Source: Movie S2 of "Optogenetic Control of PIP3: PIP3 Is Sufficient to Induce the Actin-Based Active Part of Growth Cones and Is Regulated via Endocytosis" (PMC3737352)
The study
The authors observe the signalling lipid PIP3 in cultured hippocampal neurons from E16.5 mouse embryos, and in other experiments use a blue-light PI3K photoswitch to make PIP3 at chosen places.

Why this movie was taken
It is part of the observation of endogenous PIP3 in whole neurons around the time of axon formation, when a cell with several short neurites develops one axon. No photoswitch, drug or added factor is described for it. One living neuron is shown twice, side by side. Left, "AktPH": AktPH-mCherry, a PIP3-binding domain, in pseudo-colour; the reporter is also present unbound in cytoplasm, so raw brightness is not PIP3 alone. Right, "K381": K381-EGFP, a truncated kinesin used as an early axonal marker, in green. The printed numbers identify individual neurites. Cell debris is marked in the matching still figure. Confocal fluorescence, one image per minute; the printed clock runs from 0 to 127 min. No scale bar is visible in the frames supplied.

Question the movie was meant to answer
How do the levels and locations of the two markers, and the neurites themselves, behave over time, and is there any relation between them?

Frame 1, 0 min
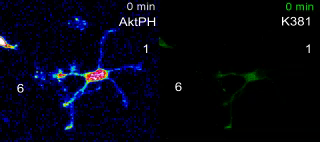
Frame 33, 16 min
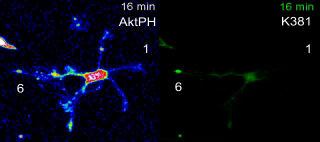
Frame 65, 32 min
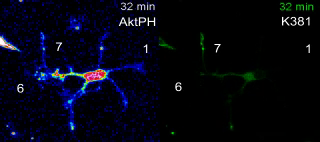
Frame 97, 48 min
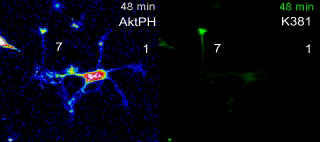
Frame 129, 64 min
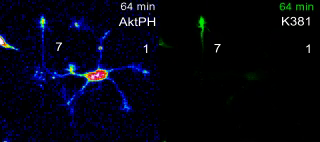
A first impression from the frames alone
A travelling swelling seeds a branch that takes K381 from the parent neurite's own tip, and the old tip then dies back. Seen: the AktPH-rich swelling moves out along neurite 6, spreads at 18-21 min, and neurite 7 is present at that spot by 25 min (frame 51). K381 bends into neurite 7 while the K381-rich knob of neurite 6 becomes isolated, beads (frame 59) and is gone by 32 min. The brightest K381 tip in the cell is therefore replaced by a branch from its own shaft. Known from other work: actin waves widen neurites, admit kinesin and can accompany branching. Inference: the wave diverted microtubule tracks into a side branch and starved the old tip, so competition can occur within one neurite as well as between sibling neurites.

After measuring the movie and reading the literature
Wave-born side branch replaces a faltering neurite tip
In one young neuron, a bulge moving along a nerve process turned sideways into a new branch that became the axon, while the process's own tip, which was only about 15 minutes old and had already stopped growing, shrank back over the next nine minutes; whether the branch caused this is untested.

Limits first. This is one event in one neuron. Neither microtubules, actin nor force is imaged, and no branch was cut, so the causal half of the claim was not tested. The counts do not make it a rule: about five waves ran along this neurite and one branched, and 0 of 2 other movies opened repeat the sequence.

What was seen. The events the first reader described are real. An AktPH-rich swelling leaves the proximal shaft of neurite 6 at about 15 min, runs outwards at wave speed, and stops at the debris from 18 to 23 min. K381 arrives with it, then moves sideways into neurite 7 between 22 and 25 min. The K381-rich knob at the end of neurite 6 splits in two, withdraws at about 1.7 pixels per minute and is at the branch base by 31-32 min. 'Dies back' is better put as withdrawn.

What speaks against the reading. The old tip was young: an earlier wave at 0-9 min went straight through the same debris and made it. It stopped advancing at 12-13 min; its K381 fell by a quarter by 17 min, when the link behind it was faintest, before the second swelling reached the branch site. The authors' own plot has neurite 6 longest at 15 min. The earliest K381 in the branch came with the wave, not from the tip. This partly meets the first reader's own refutation test.

What speaks for it. At 18-22 min the tip recovered K381 and advanced slightly; steady withdrawal began only as the branch took shape, and from 22 to 31 min knob loss and branch gain were nearly equal.

Explanation. A wave-born branch is well supported for this event. Diverted microtubules and starvation are inference. Two known processes could remove the tip without competition: decay of a wave-driven burst in about 30 min (PMC4805541) and myosin-dependent pulling of a growth cone towards a wave (PMC5741660). One event cannot separate them.

Repeats. Three later waves made no lasting branch and neurite 7 kept its K381. Movie S3 shows a shaft wave without tip replacement; Movie S7 is a weak test.

Source and literature. The paper states that neurite 7 branched from neurite 6 and plots their K381 exchange (Fig. 2), without tying the branch to a wave in the passages read. Wave-associated branches and sibling-branch competition are known (PMC8714070; PMC3911915); Flynn 2009 could not be read. What is left is one ordered sequence: a new case of a known kind.

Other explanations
1. Scheduled collapse of a wave-made burst. Winans 2016 (PMC4805541): bursts of transport decay after about 30 min and neurites then retract. Tip 6 lived about 5-9 to 31 min. FOR: early stall and early K381 dip. AGAINST: K381 and position recovered at 18-22 min; final withdrawal coincides with the branch. 0.35 as main cause.
2. Wave pulls the tip back. Growth cones retract 15-20 um towards arriving waves; blebbistatin abolishes it (PMC5741660). FOR: tip moves to the wave site, by roughly that distance, and merges there. AGAINST: it advances slightly while the wave dwells (18-22 min) and retracts as the wave leaves sideways. 0.2; can add to the main explanation.
3. Whole-cell competition: other tips lose K381 as the axon emerges (n4/5 region 2568 to 1206, 22-43 min; Fig. 2C). FOR: same period, soma drains later. AGAINST: neurite 4 dropped mainly at 10-16 min, before neurite 7 existed, and then faded much more slowly than tip 6. Contributory.
4. Debris deflected the wave. FOR: branch starts there. AGAINST: the first wave passed straight through. Could set the place, does not explain tip loss.
5. Focus, drift, display or bleaching artefact: under 0.05. Both channels agree, no drift, total K381 about 17-20 thousand units.

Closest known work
Nearest opened: PMC4805541 (Winans 2016; passages): actin waves widen neurites, raise microtubule growth and kinesin transport, the burst decays in ~30 min and the neurite retracts; competition between neurites. Left as new: the order of events in one cell, where a second wave turns into a side branch that becomes the axon while the product of the first wave withdraws into its base. Passages read do not describe this.
PMC5741660 (2017; opened, passages): arriving waves pull growth cones back, myosin-II dependent. Same: tip withdraws to the wave site. Differs: no side branch taking over.
PMC8714070 (2021; opened, passages): lamellipodium/actin-wave precursors make branches, usually unstable. Here the branch lasts over 100 min.
PMC13538037 (2026; opened, passages): somatic waves retract all neurites and favour the one entered; truncated kinesin enriched in extending neurites. Between neurites, not within one.
PMC3911915 (2014; opened, passages): cites and models growth of one branch with retraction of its sibling; within-neurite competition is a known idea.
PMC9596160 (2022; opened, passages): kinesin light chain and sister branches; not this event.
PMC6168249 (abstract only): actin blobs stall where dendrite branches then form.
PMC2845293 (Flynn 2009, cited title: waves promote axonogenesis and branching): not readable, so it may already show this.

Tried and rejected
Artefact of drift, repeats, bleaching or focus: rejected.
Old tip as an established neurite end: rejected; made beyond the debris at 5-9 min by an earlier wave.
Tip healthy until the branch forms: rejected; stall and K381 dip precede the wave's arrival, with partial recovery later.
Every wave branches or costs the old tip: rejected, 1 of about 5.
Movie S3 as a repeat: not the same sequence.
Equal K381 loss and gain as proof of transfer: not accepted; display units, and the wave delivers its own K381.
Pseudo-colour inversion used only as a rank of brightness, because palette residuals were high.

